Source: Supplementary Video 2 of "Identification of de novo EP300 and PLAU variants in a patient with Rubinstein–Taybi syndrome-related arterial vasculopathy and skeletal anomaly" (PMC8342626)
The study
The authors sequenced the genomes of a patient with skeletal and arterial abnormalities and the patient's parents, then used translation-blocking morpholinos (MOs) in zebrafish to test the roles of ep300a/b and plaua/b in the intersegmental vessels (ISVs) of the trunk.

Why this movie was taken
It is the control of a set of blood-flow recordings from larvae injected with different MOs. This larva received the standard control MO at the one-cell stage. It is a live Tg(gata1:dsred) larva at 3 days post-fertilization, anaesthetised with Tricaine and embedded in low-melting agarose. Red blood cells carry a red fluorescent protein, shown orange-red on black; vessel walls are not labelled. Single panel, lateral view of the trunk, dorsal to the top and anterior to the left. The methods say blood flow was recorded for 30 s; the file has 300 frames (about 0.1 s each if it covers the full 30 s, which is not stated). No clock or scale bar is visible in the frames checked.

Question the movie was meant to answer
How do red blood cells move, if at all, in the ISVs of a control-injected larva?

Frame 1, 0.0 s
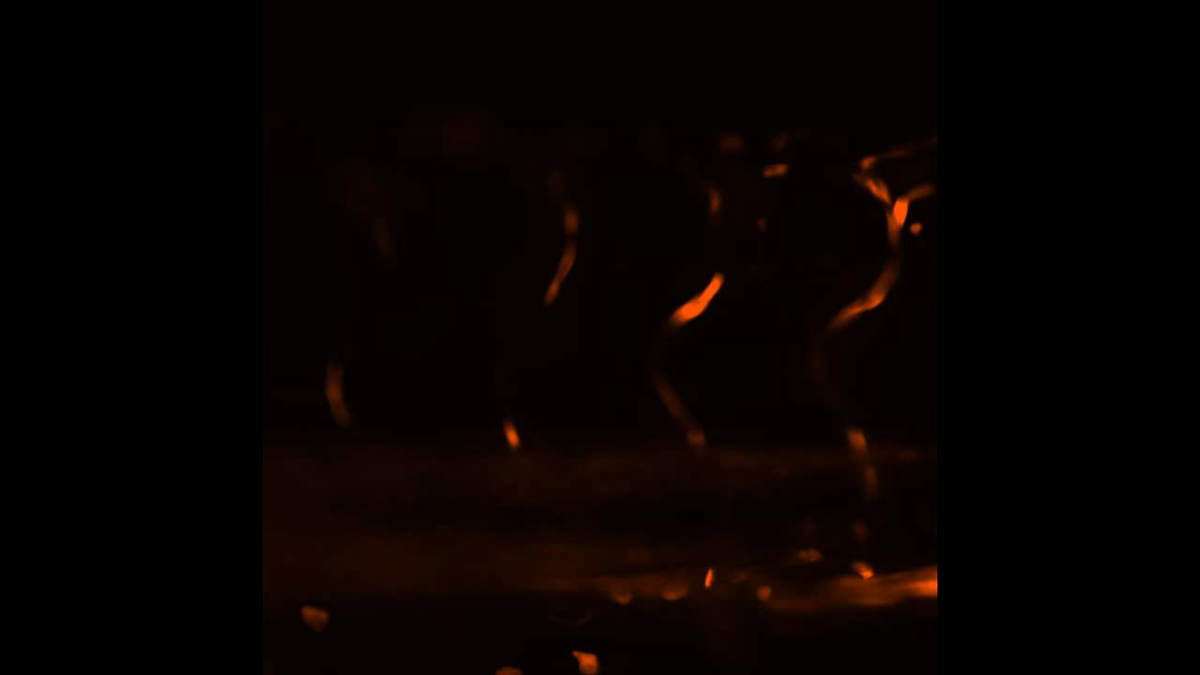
Primitive red blood cells, marked by DsRed under gata1 control, trace the trunk circulation of this 3-day-old larva, whose vessel walls are unlabelled. In zebrafish of this age, the heart drives blood tailward through the dorsal aorta. Arterial ISVs carry some of it up between the somites to the paired dorsal longitudinal anastomotic vessel (DLAV), and venous ISVs return it to the posterior cardinal vein. Cells can circulate only if these narrow tubes are open and connected, so their movement tests ISV function, and this control-MO larva sets the baseline for the ep300 and plau knockdowns.

Red cells already occupy four successive ISVs, following their bends up the trunk, so these vessels have lumens wide enough to admit cells. The most posterior ISV holds cells up to a branched junction, probably with the DLAV. Its cells also continue ventrally across the level of the aorta, suggesting a venous connection. Many cells appear as streaks, probably from movement during the exposure, though deformation or single-file packing could contribute. The hazy axial bands fit fast flow in the aorta and vein, partly out of focus. Compact cells along and below the vein may be slow or stationary. One frame cannot establish direction or speed.

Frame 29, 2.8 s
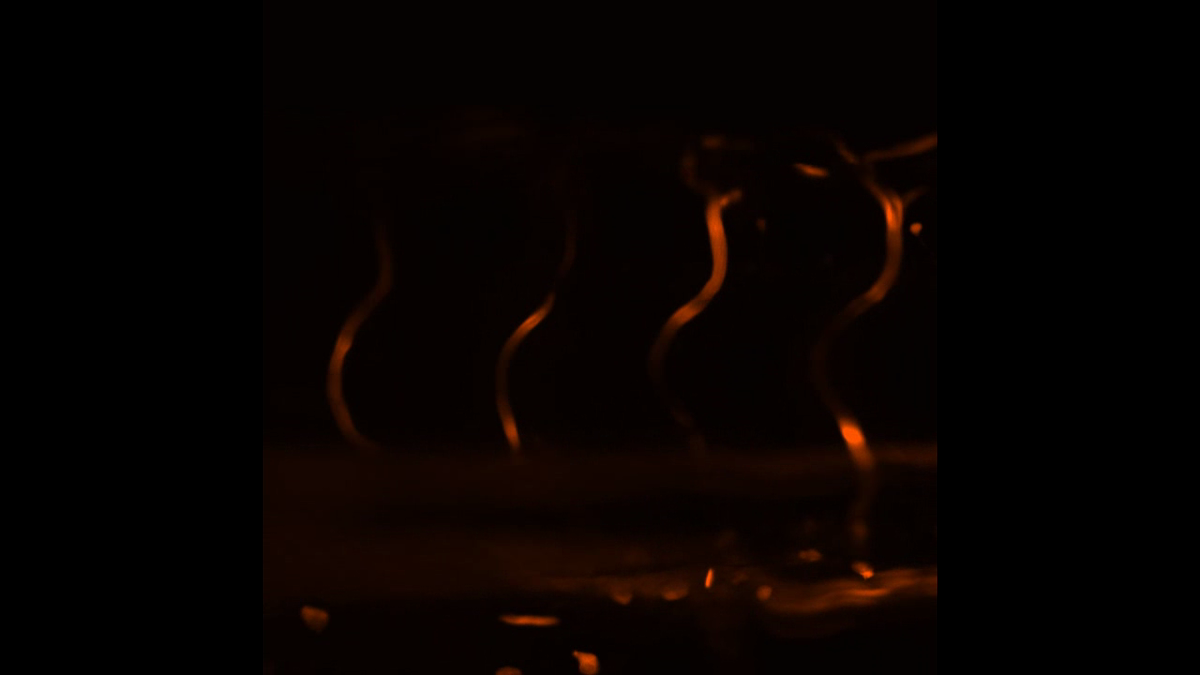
Blood is flowing through all four ISVs in this control larva, and successive frames show which way. In the second ISV, cells climb from the aorta toward the DLAV (for example 0.7–0.9 s), so this vessel works as an artery. In the first, third and fourth, cell images descend from frame to frame, so these work as veins. In the axial vessels, the aortic signal shifts tailward and the vein's headward, as expected.

Cells appear short and separate, then stretch into streaks, about every 0.45 s. This rhythm fits faster and slower phases of each heartbeat smearing the cells by different amounts, although changing cell number also contributes.

The third ISV fills up to a fork near the DLAV. Between it and the fourth, a few discrete cells move far more slowly: a pair creeps headward and reaches the third ISV's mouth by about 2.5 s, while another cell begins to drift tailward. Flow in this dorsal segment is therefore weak. Below the vein, single cells pass tailward along a separate vessel.

By contrast, several compact bodies along and below the vein hold their positions throughout. They are stationary, perhaps adherent or extravascular blood cells, or autofluorescent cells.

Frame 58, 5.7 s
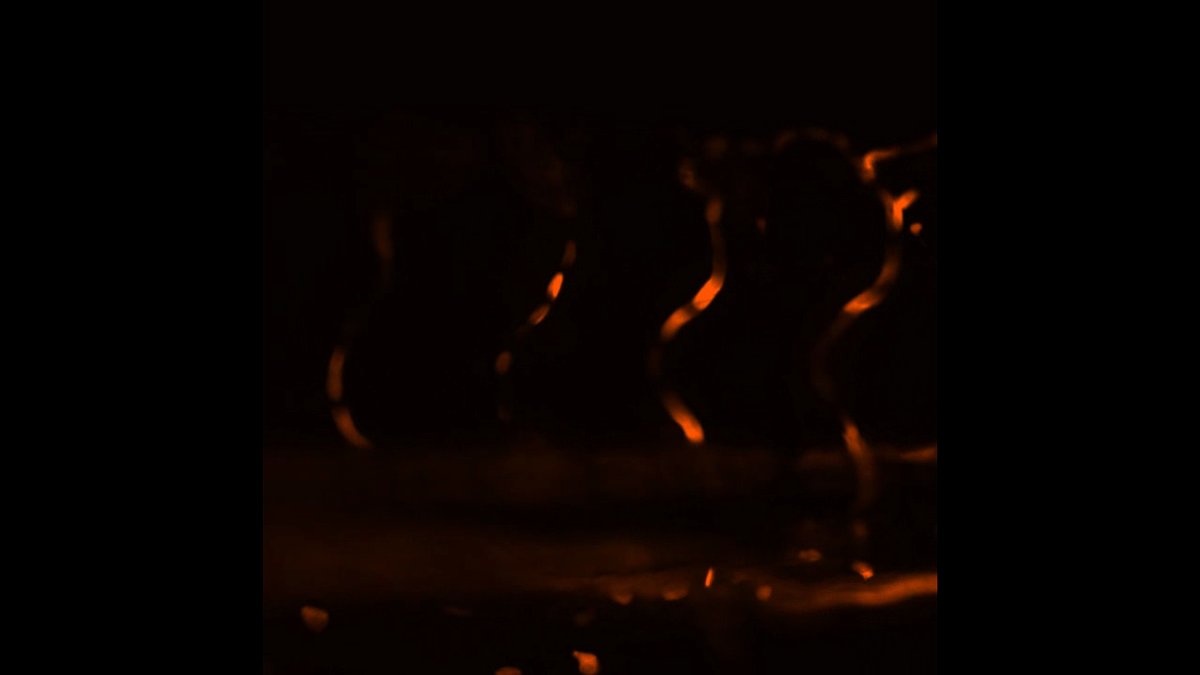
Flow continues through all four ISVs, and the DLAV now shows itself as a route between them. A faint chain of cells arches between the upper ends of the third and fourth ISVs and moves tailward toward the fourth, while cells just behind the third ISV's dorsal loop turn the other way and enter the third. The arch therefore feeds both drainage vessels.

In a quieter channel beneath the arch, the pair at the third ISV's mouth disappears by about 3.4 s as bright cells fill the tube below it, so it probably entered. Another pair creeps tailward from about 2.6 s, pauses near the fourth ISV's fork, and is drawn into the stream at about 4.6 s. Cells fill both dorsal arms of the fork, so both are open.

In the second ISV, a nearly continuous streak has resolved into single cells separated by plasma gaps, and images in the first and third are also shorter. This shared change fits a slower phase of the cardiac cycle, probably diastole. The persistently dim bend of the fourth ISV probably lies out of focus, since cells brighten on either side. The compact bodies near the vein remain stationary.

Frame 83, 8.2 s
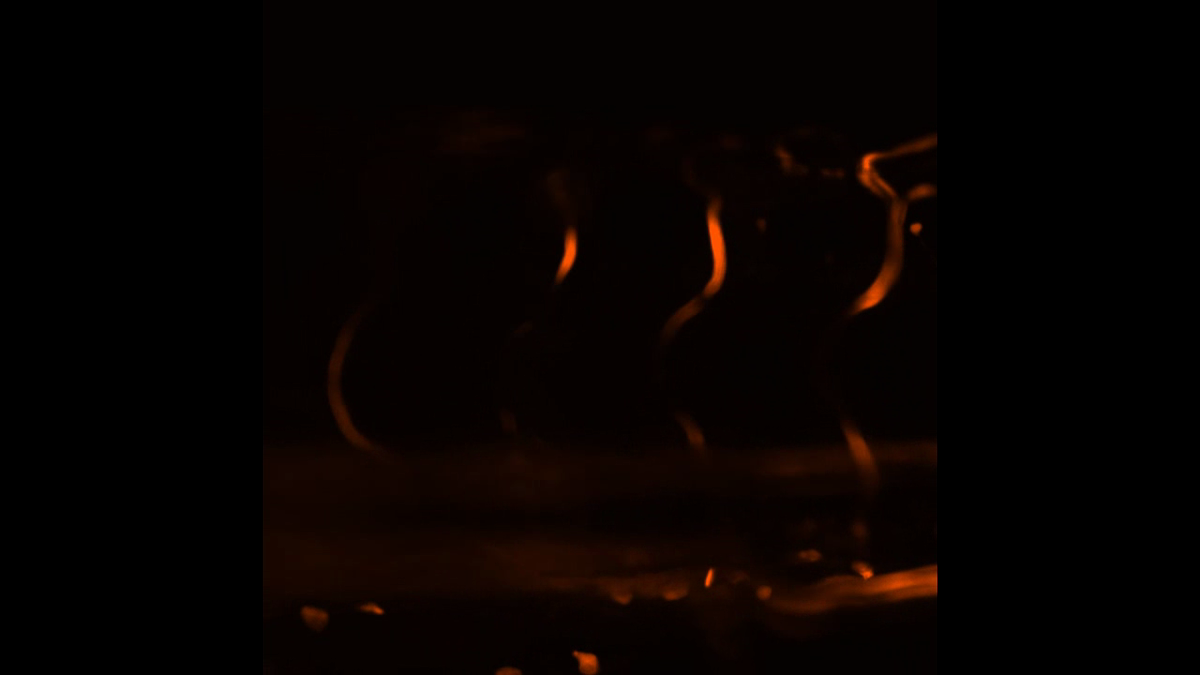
Flow through all four ISVs continues without arrest, up the second and down the other three. Cell images shorten in the first three around 7.4 s and lengthen together by 7.8 s, in step with the beat of about 0.45 s. Cell supply is uneven: the second ISV now carries one bright streak above a nearly empty stretch. That is probably a passing plasma gap, since cells filled the same stretch moments earlier.

At the fourth ISV's fork, both dorsal arms are perfused, and thin parallel strands run side by side just below. With flow descending in the trunk, this fits two streams merging in a drainage vessel wide enough for more than one file.

Between the third and fourth ISVs, cells again mark the quiet channel beneath the dorsal arch. They leave a dip in the arch at about 7.2 s and creep tailward toward the fourth ISV, so this channel is probably a side loop of the DLAV rather than a separate supply. Below the vein, isolated cells pass along one line, supporting a sparsely filled vessel, perhaps supplying the gut. The stationary bodies have not moved.

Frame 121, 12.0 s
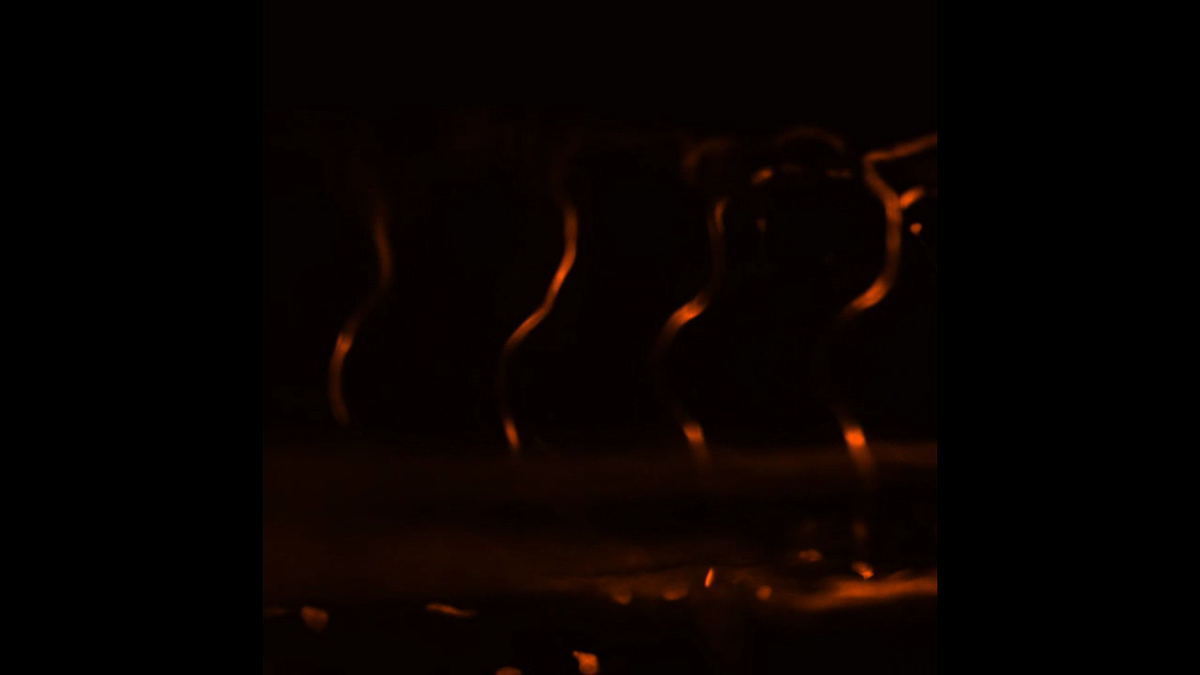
The heart is still driving red cells up the second ISV and down the other three, and the shared pulse stands out. Streak sharpness in all four rises and falls together about every 0.44 s. If the file spans the full 30 s, that is about 136 beats per minute, below an average of 186 reported at this age (PMC9251365), perhaps because of the anaesthetic. In each ISV, cells move roughly two to four times farther per frame in the fast phase than in the slow one.

The second ISV's empty stretch refilled within about a second, so it was a plasma gap, not a blockage. Cells also reach the upper first ISV and trace the fourth's dim middle bend, confirming these stretches are open. A faint out-of-focus band moves tailward from the top of the second ISV toward the third, so the DLAV probably carries this artery's output to the veins behind it.

In the channel beneath the arch, a bright pair creeps headward while fainter cells creep tailward, parting from about the same place. The arch probably feeds this channel near its middle, with weak flow draining toward a vein at each end. Bodies near the vein remain stationary.

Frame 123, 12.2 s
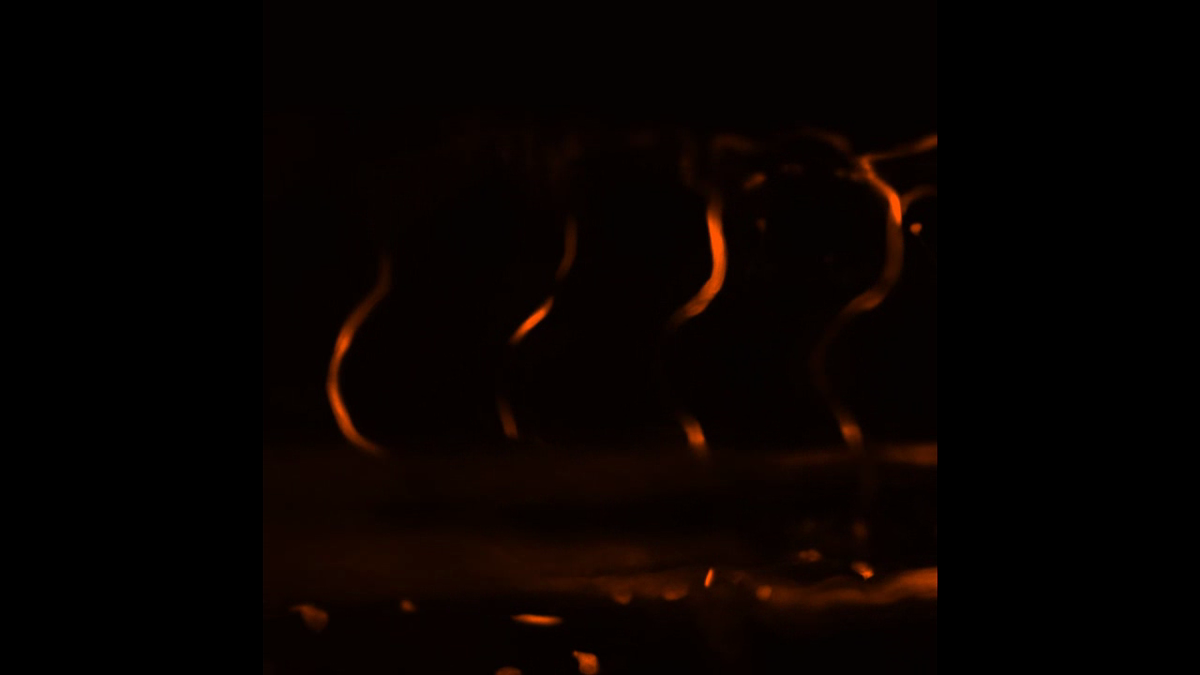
Successive frames catch two streams joining at the fork of the fourth ISV. A cell in the posterior dorsal arm reaches the junction within 0.1 s. By 12.2 s that arm has dimmed and bright cells extend from the other arm into the ISV trunk. Two DLAV streams thus take turns entering a vessel that flows ventrally, as an intersegmental vein should.

Below the vein, what looks like one elongated cell advances tailward by similar steps, with another cell appearing behind it. That fits the supraintestinal artery along the gut, where flow runs head to tail in larvae of similar age (PMC4689221), though the gut itself is not labelled here.

Flow in the second ISV smooths into a thin streak at 12.1 s, then resolves into a short cell image with gaps at 12.2 s. A beat spans only four or five frames, so speed can change within 0.1 s, but the streaks in the first and third ISVs have not shortened in step. Cells fill the first ISV down to the aortic level and are descending, so they are leaving it. The small DLAV pair still creeps headward.

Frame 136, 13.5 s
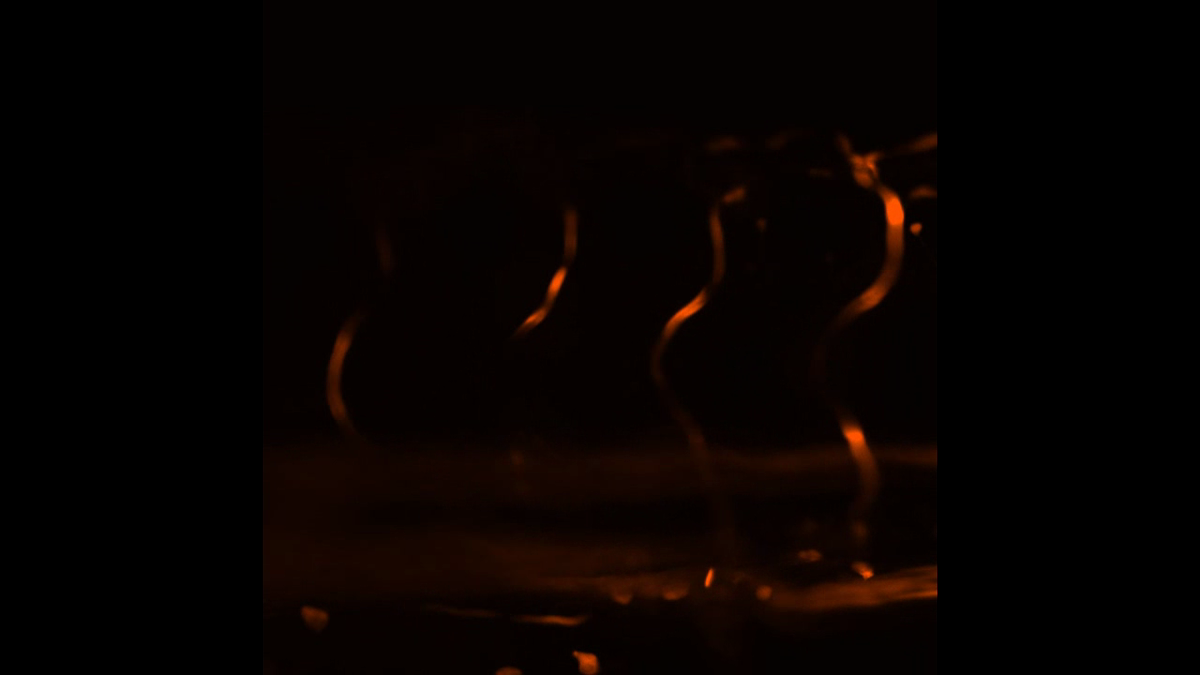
The third ISV continues to drain the DLAV. The small pair that had been creeping headward comes still closer to it by 13.3 s, and at 13.5 s what is probably the same pair rests at its mouth, touching the streak inside. Faint cell signal also runs from the ISV's base past the aorta toward the posterior cardinal vein, as in the fourth. Descending flow, entry above and this ventral continuation together make it an intersegmental vein. Since both the third and fourth ISVs drain the DLAV, the quiet channel between them is probably a watershed, which would explain the slow drift in opposite directions seen earlier.

Cells in the first three ISVs stretch into dimmer, smoother streaks at 12.6 and 13.3 s, while shorter images dominate at times between, in keeping with the shared pulse. The fourth pulses too, though its wide, often multi-file column and crowded fork make single cells harder to see.

Cells keep passing tailward through the vessel below the vein. At its far end they turn dorsally toward the underside of the vein and fade, so they may join it there or leave the focal plane. The stationary bodies stay put.

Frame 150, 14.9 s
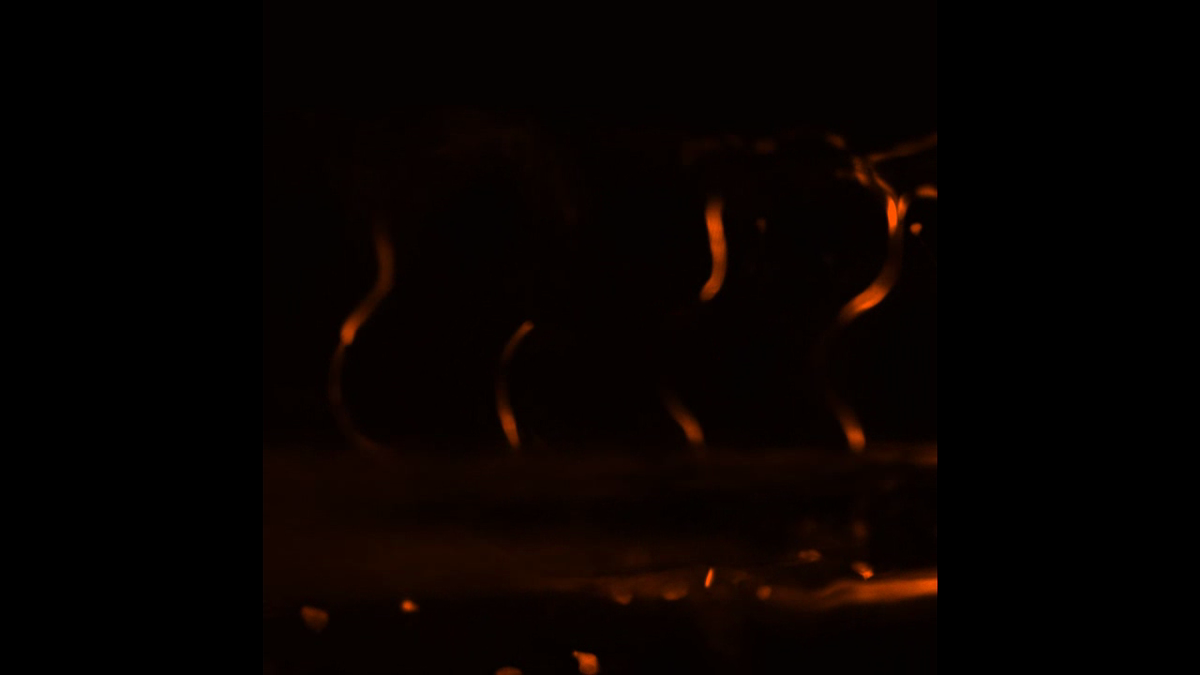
The third and fourth ISVs continue to behave as drainage vessels. The pair held at the mouth of the third ISV stays there at 13.7 s, then what is probably the same pair lies just inside at 14.0 s and lower at 14.2 s, swept ventrally once it meets the faster stream. At the fourth ISV's fork, cells from both dorsal arms fill the junction at 14.7 s and lie side by side by 14.9 s, as expected of two streams sharing a wide trunk.

The first three ISVs show smoother streaks at 14.4 and 14.7 s, then blunter-ended images at 14.9 s, probably as the pulse slows. The bright patch at the fourth's base recurs in one place throughout, so it probably marks where the vessel comes into focus.

Plasma gaps now separate cells in the second and third ISVs. Below the vein, the vessel shows no cells from 14.0 to 14.7 s, then one compact cell, so its supply is intermittent.

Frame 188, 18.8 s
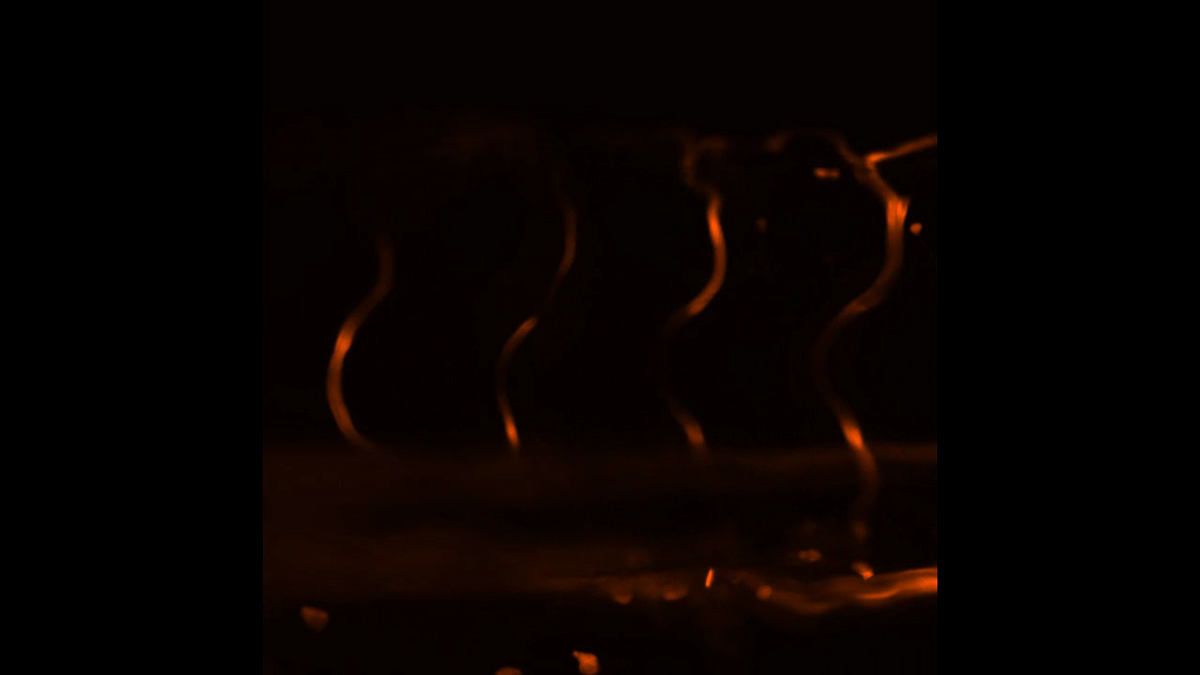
The heart keeps driving pulsatile flow through all four ISVs, and the clearest slow phases are now at 16.9 and 18.2 s. Then the second ISV resolves into single cells spaced by plasma and the first and third carry short images; at 17.5 and 18.8 s they smear into streaks. The first ISV also nearly empties at 16.3 s and is well filled by 18.8 s, again showing that cell supply fluctuates while the vessel stays open.

The fourth ISV's cells repeatedly form a continuous path past the aorta toward the posterior cardinal vein, as its descending flow requires. The first ISV also carries cells ventrally, so it is probably a vein whose last stretch is too far out of focus to follow. The second shows no such extension and its cells rise, leaving it the only artery of the four.

In the channel beneath the DLAV arch, a cell leaves the arch's dip at about 16.6 s and, as one cell or a small cluster, drifts slowly tailward toward the fourth ISV through 18.8 s, fitting weak flow near the watershed. The vessel below the vein carries cells until about 17.3 s, then shows none.

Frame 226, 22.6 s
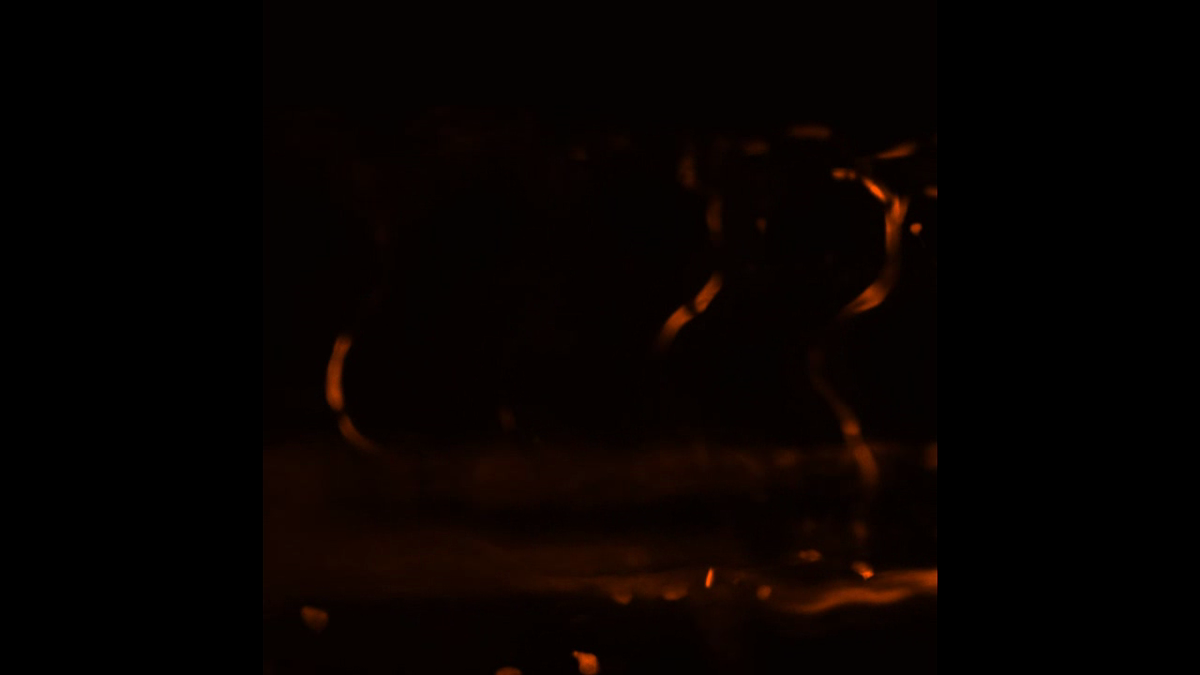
The slow phase of the pulse now shows in the feeder vessel as well as the ISVs. At 22.6 s the hazy aortic band breaks into separate blobs, probably individual red cells, while cells in the first and third ISVs and the DLAV are short and distinct. A similar slow phase appears at 21.3 s, with smoother streaks at 20.1 and 22.0 s, as expected of one shared cardiac pulse.

The second ISV, well filled at 20.1 s, thins out and is almost cell-free by 22.6 s. It empties from the base upward as its last cells move on toward the DLAV, so fewer cells are entering at its aortic origin. No stalled column remains, but flow cannot be judged while it carries mostly plasma.

At the fourth ISV's fork, cells crowd the junction at 22.0 s and have cleared to narrow strands by 22.6 s, so the convergence is brief congestion, not a blockage. The small cluster drifting tailward reaches that vessel's dorsal arm at about 19.2 s, then lingers there. Single cells again pass below the vein from 19.4 to 22.0 s.

